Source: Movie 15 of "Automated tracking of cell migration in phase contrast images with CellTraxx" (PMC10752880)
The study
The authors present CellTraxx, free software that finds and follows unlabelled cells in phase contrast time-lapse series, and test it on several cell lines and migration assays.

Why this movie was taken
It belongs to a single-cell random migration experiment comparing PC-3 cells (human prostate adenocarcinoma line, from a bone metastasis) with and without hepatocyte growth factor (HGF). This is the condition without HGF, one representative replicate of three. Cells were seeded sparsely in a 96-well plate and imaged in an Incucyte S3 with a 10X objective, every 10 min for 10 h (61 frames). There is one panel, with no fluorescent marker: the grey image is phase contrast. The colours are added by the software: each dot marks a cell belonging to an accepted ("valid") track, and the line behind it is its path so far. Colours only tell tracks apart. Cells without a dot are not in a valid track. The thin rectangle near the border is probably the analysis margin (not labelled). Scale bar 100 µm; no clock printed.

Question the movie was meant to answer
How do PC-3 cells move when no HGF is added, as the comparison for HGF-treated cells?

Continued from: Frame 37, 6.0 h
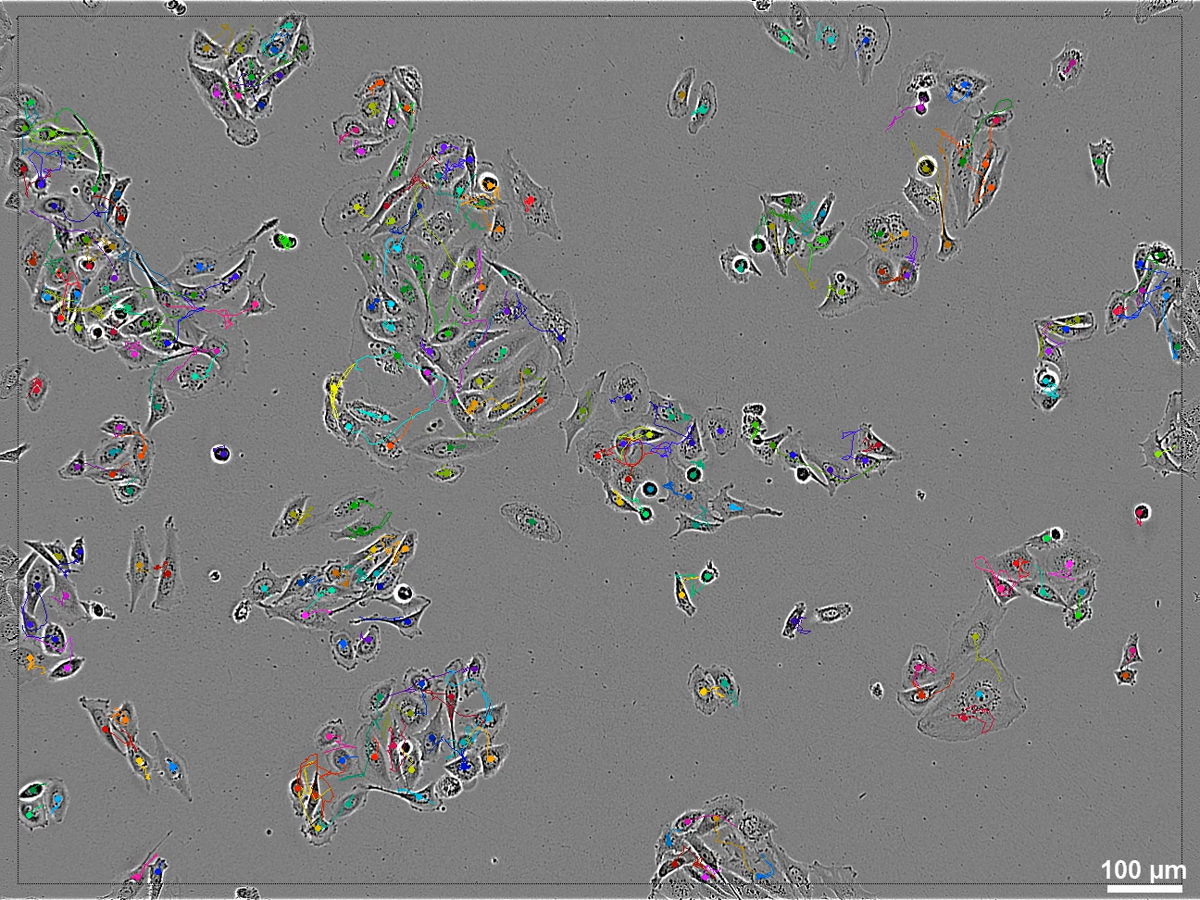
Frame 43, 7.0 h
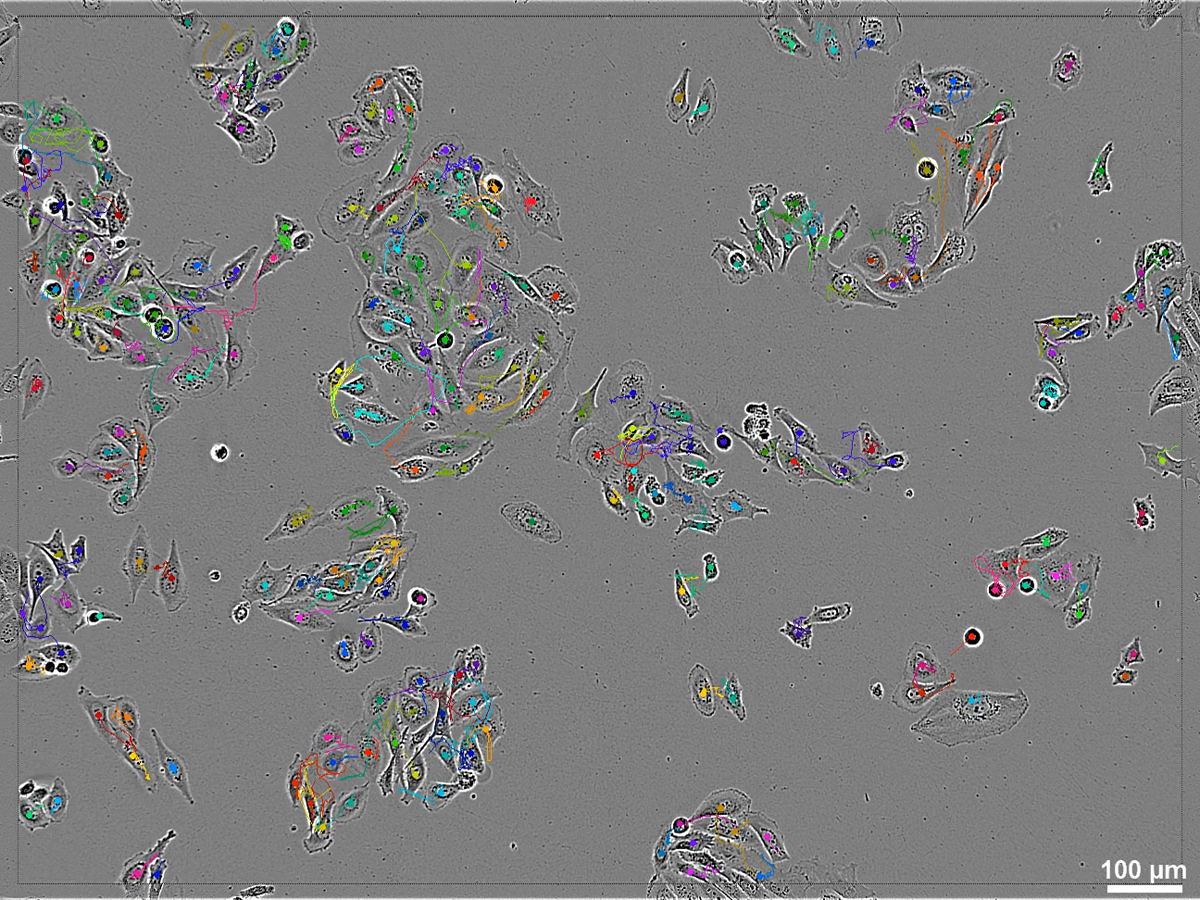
PC-3 cells lose one contact and make another at the left cluster. The arm toward the outer cell is gone by 6.5 h, supporting retraction or failure. Meanwhile, the spiky cell that had stalled regains a long axis and advances about 55 µm, mostly before 6.5 h. It reaches the outer cell's flattening daughters by 7.0 h. Its stop was a pause in polarity, and baseline crawling again restores cohesion rather than scattering cells.

At lower right, the giant flat cell loses its upper neighbour, which narrows and becomes a ball by 6.5 h. The giant draws in that margin and elongates sideways, perhaps because losing the contact changes its tension or adhesions.

The lone ball near the right border becomes two-lobed by 6.8 h, then spreads spikily, consistent with division. Two cells in the nearby group round by 6.5 h. The isolated left ball remains undivided after about 3.3 h, strengthening the case against normal mitosis.

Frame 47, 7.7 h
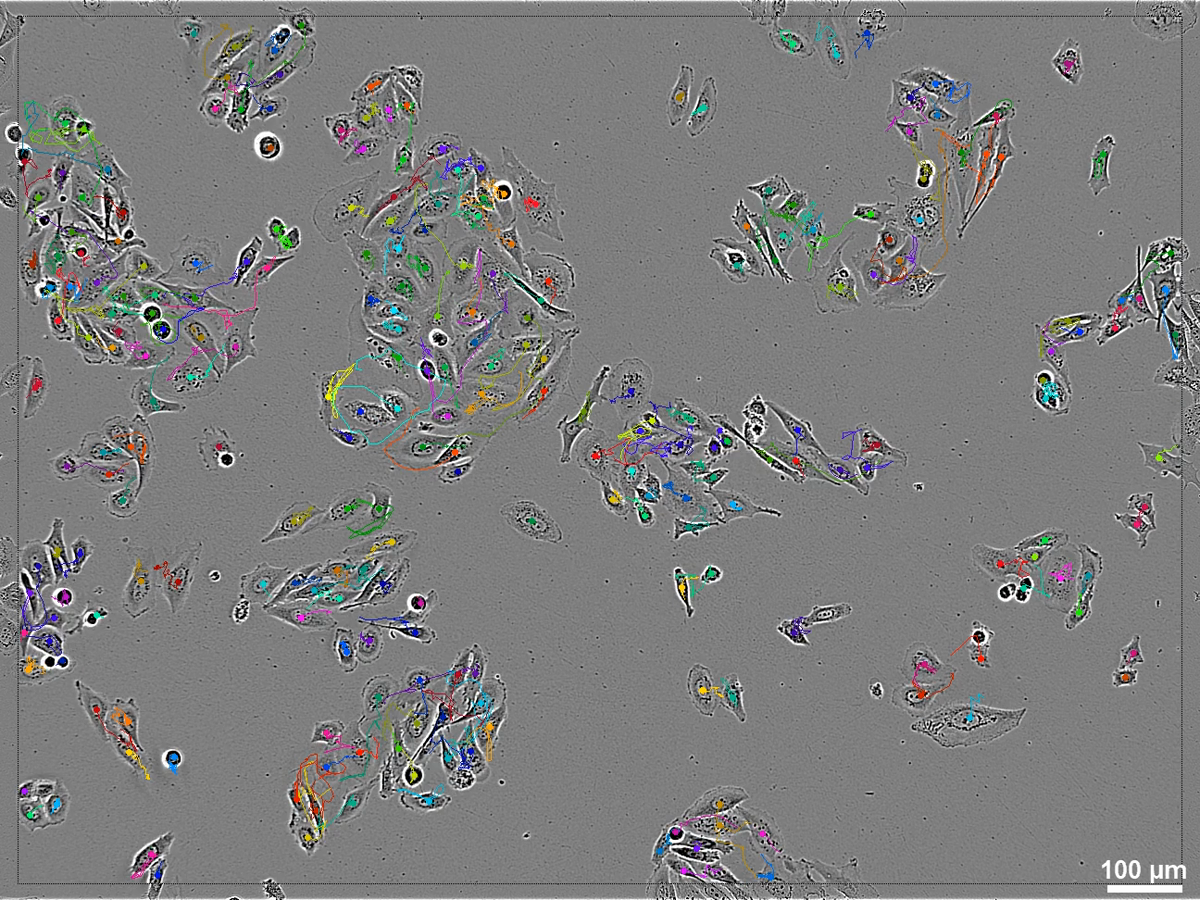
The long-arrested ball in the open ground at left finally regains grip, about 3.5 h after rounding. From 7.2 h it puts out spikes, and by 7.7 h a thin, ragged sheet has spread beside a compact, bright round body. The earlier case for death or simple poor attachment of the whole cell is therefore weakened. Delayed, uneven division fits, as does slippage out of mitosis with a large bleb or fragment; DNA content would decide.

Ordinary mitosis runs much faster. The ball above the giant flat cell is two-lobed by 7.2 h, roughly 40 min after rounding, and its daughters are flattening by 7.7 h. The upper-right ball is a second slow case: round since about 4.3 h, it becomes two-lobed only by 7.7 h, so a long delay can still end in cleavage.

A broad cell below the top-left group collapses into a ball between 7.5 and 7.7 h, probably through rapid adhesion loss and cortical tension. An isolated lower-left spindle rounds by 7.5 h. Travel is modest: the cell that reached the outer daughters largely stays beside them, and the islands persist.

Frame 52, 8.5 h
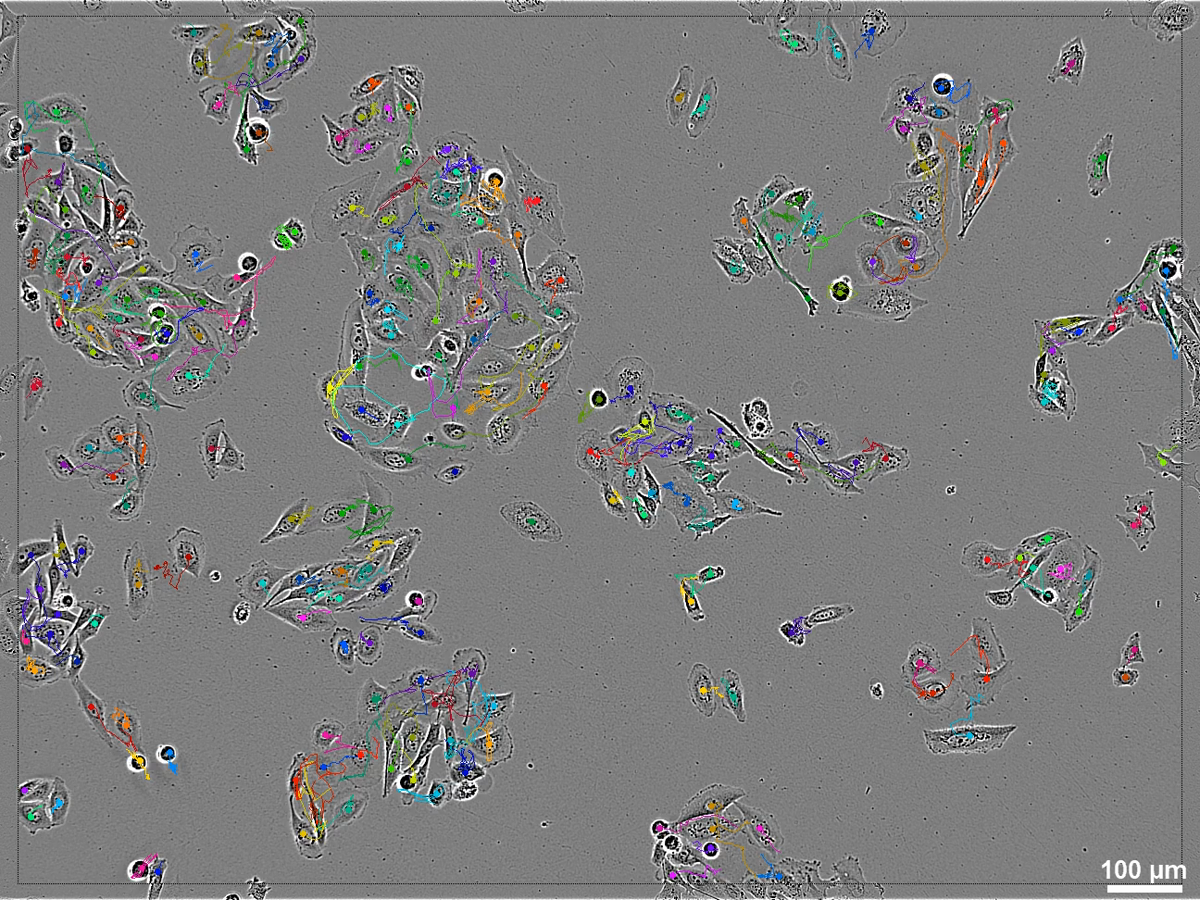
PC-3 cells resolve the case of the long-arrested ball at left: its sheet and compact body even out into two flat cells by 8.0 h, with a bright boundary between them that persists to 8.5 h. Delayed, initially uneven division now looks more likely than slippage, though chromosome segregation cannot be judged.

Migration and division share the same machinery. The crawler that joined the left cluster's outer pair backs away by about 40 µm and loses that contact by about 8.0 h, while the spindle that had followed close beside it shortens at about 8.2 h and is a ball by 8.3 h. The spindle at the middle island's left edge also rounds by 8.5 h, as do several other cells. The ball below the top-left group remains undivided after about 0.8 h, but a neighbour stretches down to touch it.

Inside the central island, a gap opens from about 8.2 h as flat cells draw back and elongate around it, probably because contractile tension exceeds weak junctions. At lower right, new daughters spread toward the giant cell, which narrows and shortens.

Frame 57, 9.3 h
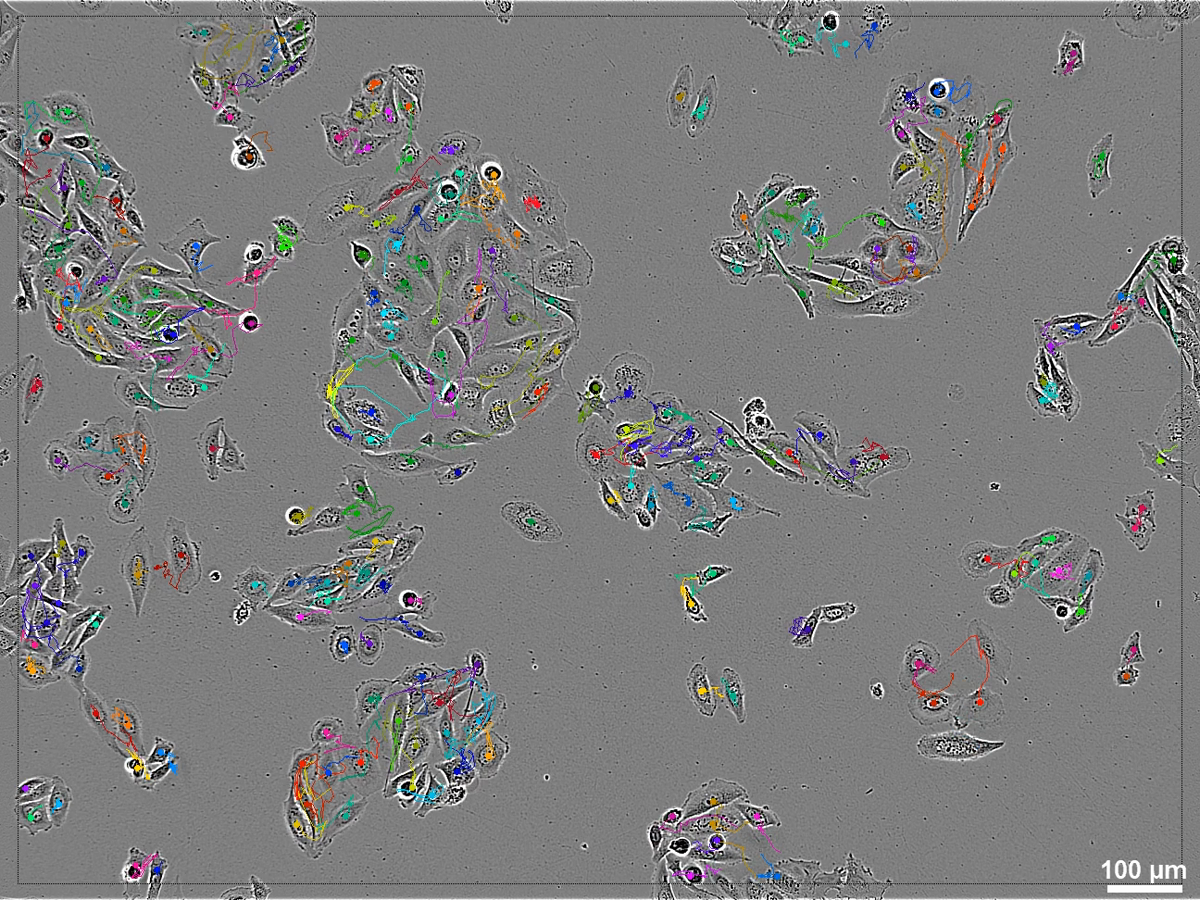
PC-3 cells keep passing through mitosis, and ordinary divisions remain fast. The ball at the middle island's left edge becomes a joined pair by 9.0 h, about half an hour after rounding, and the ball near the left cluster's outer pair is two-lobed at the same time. The ball beneath the upper-right group gives way to elongating cells over the same period, so daughters quickly rebuild adhesions and an axis.

New cells enter rounding: a spindle above the group below the central island collapses between 8.8 and 9.0 h, and a long cell at the left cluster's outer tip between 9.0 and 9.2 h. This tip cell pulls in its ends first, as expected if adhesions fail while the cortex contracts.

Below the top-left group, the stretched neighbour thins to a stalk by 8.8 h, and by 9.0 h the stalk is gone. The ball shifts away from the group by nearly 20 µm and the neighbour's spread part draws in around it, so the arm was probably under tension and gave way on the group's side. The ball remains undivided after about 1.6 h, so its mitosis is probably delayed, or it is unhealthy.

The central island's gap persists, bordered by elongated cells, while the islands still do not scatter.

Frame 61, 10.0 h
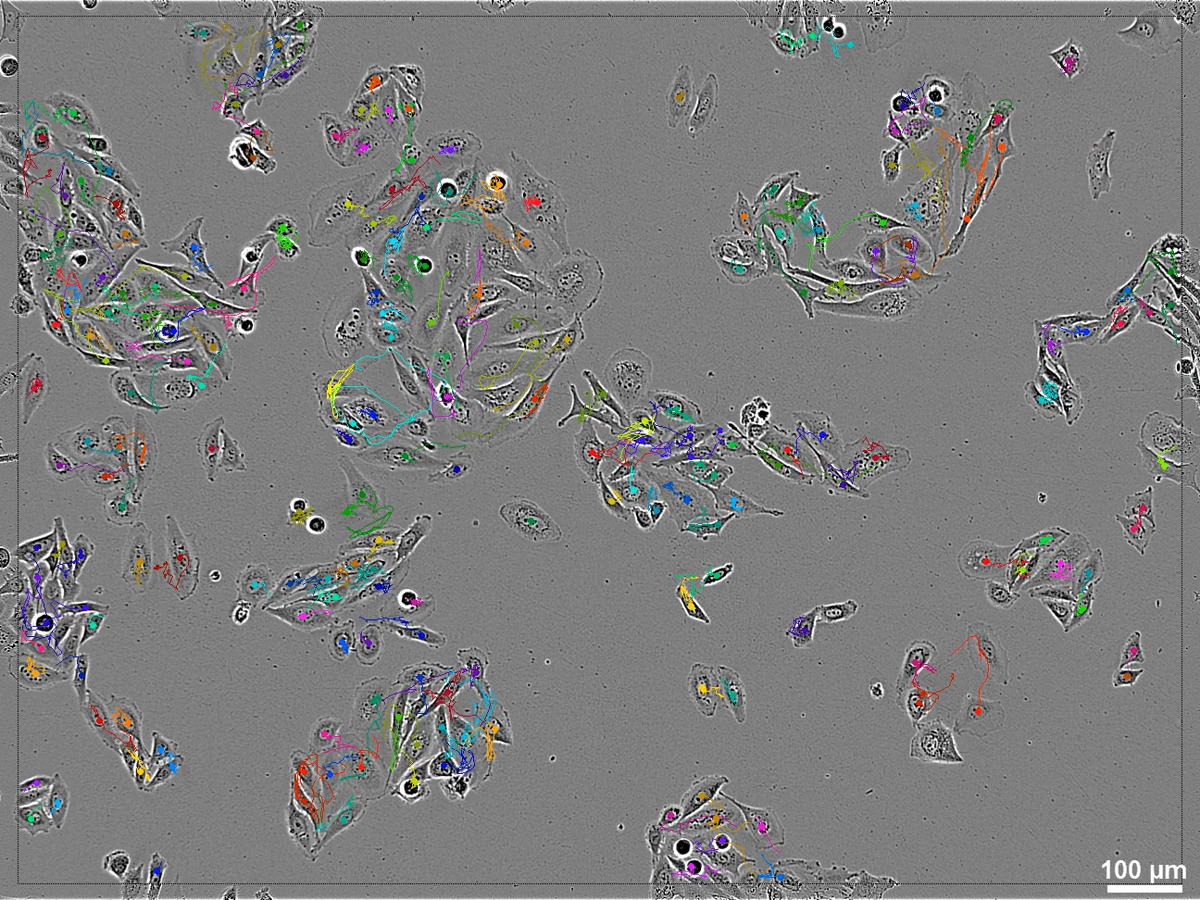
PC-3 cells end the film still dividing and moving locally, with the islands intact. Beside the ball below the central island, a flat neighbour collapses by 9.5 h into a second ball, so this touching pair is two rounding cells, not daughters. The first of them then turns two-lobed by 9.8 h, about 50 min after rounding, and one lobe is spiky and spreading by 10.0 h, consistent with cleavage; the second stays round. A central-island cell also rounds between 9.8 and 10.0 h.

The delayed ball below the top-left group turns lobed from about 9.5 h, some 1.8 h after rounding, but the neighbour pressed around it hides which lobes and which spread part belong to it. Late cleavage or blebbing both fit. In contrast, the pair at the middle island's left edge spreads into long, branched cells.

The giant lower-right cell shortens steadily from about 120 to 70 µm between 9.3 and 10.0 h, probably as its trailing adhesions fail, and now lies against its upper neighbours.

Without added HGF, PC-3 cells can thus crawl, but mostly in brief, reversing runs along neighbours. Rounding and recoil also displace cell centres, so track length alone overstates migration.

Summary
PC-3 cells crawl by coupling protrusion and substrate grip to rear contraction, and they rework the same adhesions and actomyosin cortex to divide. Here division changed the population at least as much as travel did. Cells rounded from the first hour to the last, and many cleaved within about 30–70 min, such as the isolated cell below the middle of the field (ball by 2.3 h, two cells by 2.8 h). Daughters flattened quickly but often stayed together: that pair is still side by side at 10.0 h. Others took much longer: the lone left ball and one in the upper-right group (4.3–7.7 h) each stayed round for about 3.5 h.

Crawling was uneven. A small cell at the central island's edge moved roughly 80 µm between 0.8 and 1.8 h, and a small spindle later shuttled back and forth there, mostly before 5.2 h. At the left cluster, arms and a crawler made and lost contacts (2.2–8.0 h). The giant lower-right cell shortened steadily from about 120 to 70 µm between 9.3 and 10.0 h. By 10.0 h the islands were fuller but had not scattered.

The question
Without HGF, PC-3 cells move mostly in short, intermittent, often reversing runs, with large differences between cells. Tracked cells end a typical hour only about 10 µm from where they began it (median), and about 22 µm after 4 h, so much of their motion cancels out. A few are fast and briefly persistent (1.8 h; the top 5% exceed about 40 µm in an hour), whereas an isolated oval cell near the centre is in almost the same place at 0.0 and 10.0 h.

The movie answers the question well for the baseline, and the companion movie with HGF gives the contrast: the same measurement there yields about 18 µm in 1 h and 45 µm in 4 h. This is one replicate of each, with positions read from the tracking dots. Rounding, division and tail recoil also shift cell centres, and cells without valid tracks are missing. "Without HGF" need not mean without MET activity: in other work, PC-3 MET is phosphorylated even when no HGF is added (PMC3418572).

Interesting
1. Mitotic timing varies greatly. The left ball rounded by 3.7 h, regained grip from 7.2 h and became two cells by 8.0 h; the upper-right ball was similarly slow, and one near the top of the central island stayed round for most of the film. This could reflect checkpoint delay from chromosome misalignment or extra centrosomes, or failing cells. Delay is clear; cause is a guess. Test with H2B and tubulin reporters, plus brief Mps1 inhibition.

2. The longest runs followed neighbours, while several isolated cells and daughter pairs barely moved. Contact may guide or stimulate crawling, although autocrine signals or selective viewing could also explain it. Moderate confidence in the pattern, low in the mechanism. Compare speed with local density, and single cells with pairs on micropatterns or lines.

3. Islands persist although PC-3 junctions are thought to be weak, and arms bridge gaps before thinning or giving way. Residual adhesion, or simply slow dispersal of daughters, could keep islands together. Persistence is clear; adhesion is uncertain. Image cadherins, sever arms by laser, and block division to see whether islands still hold.

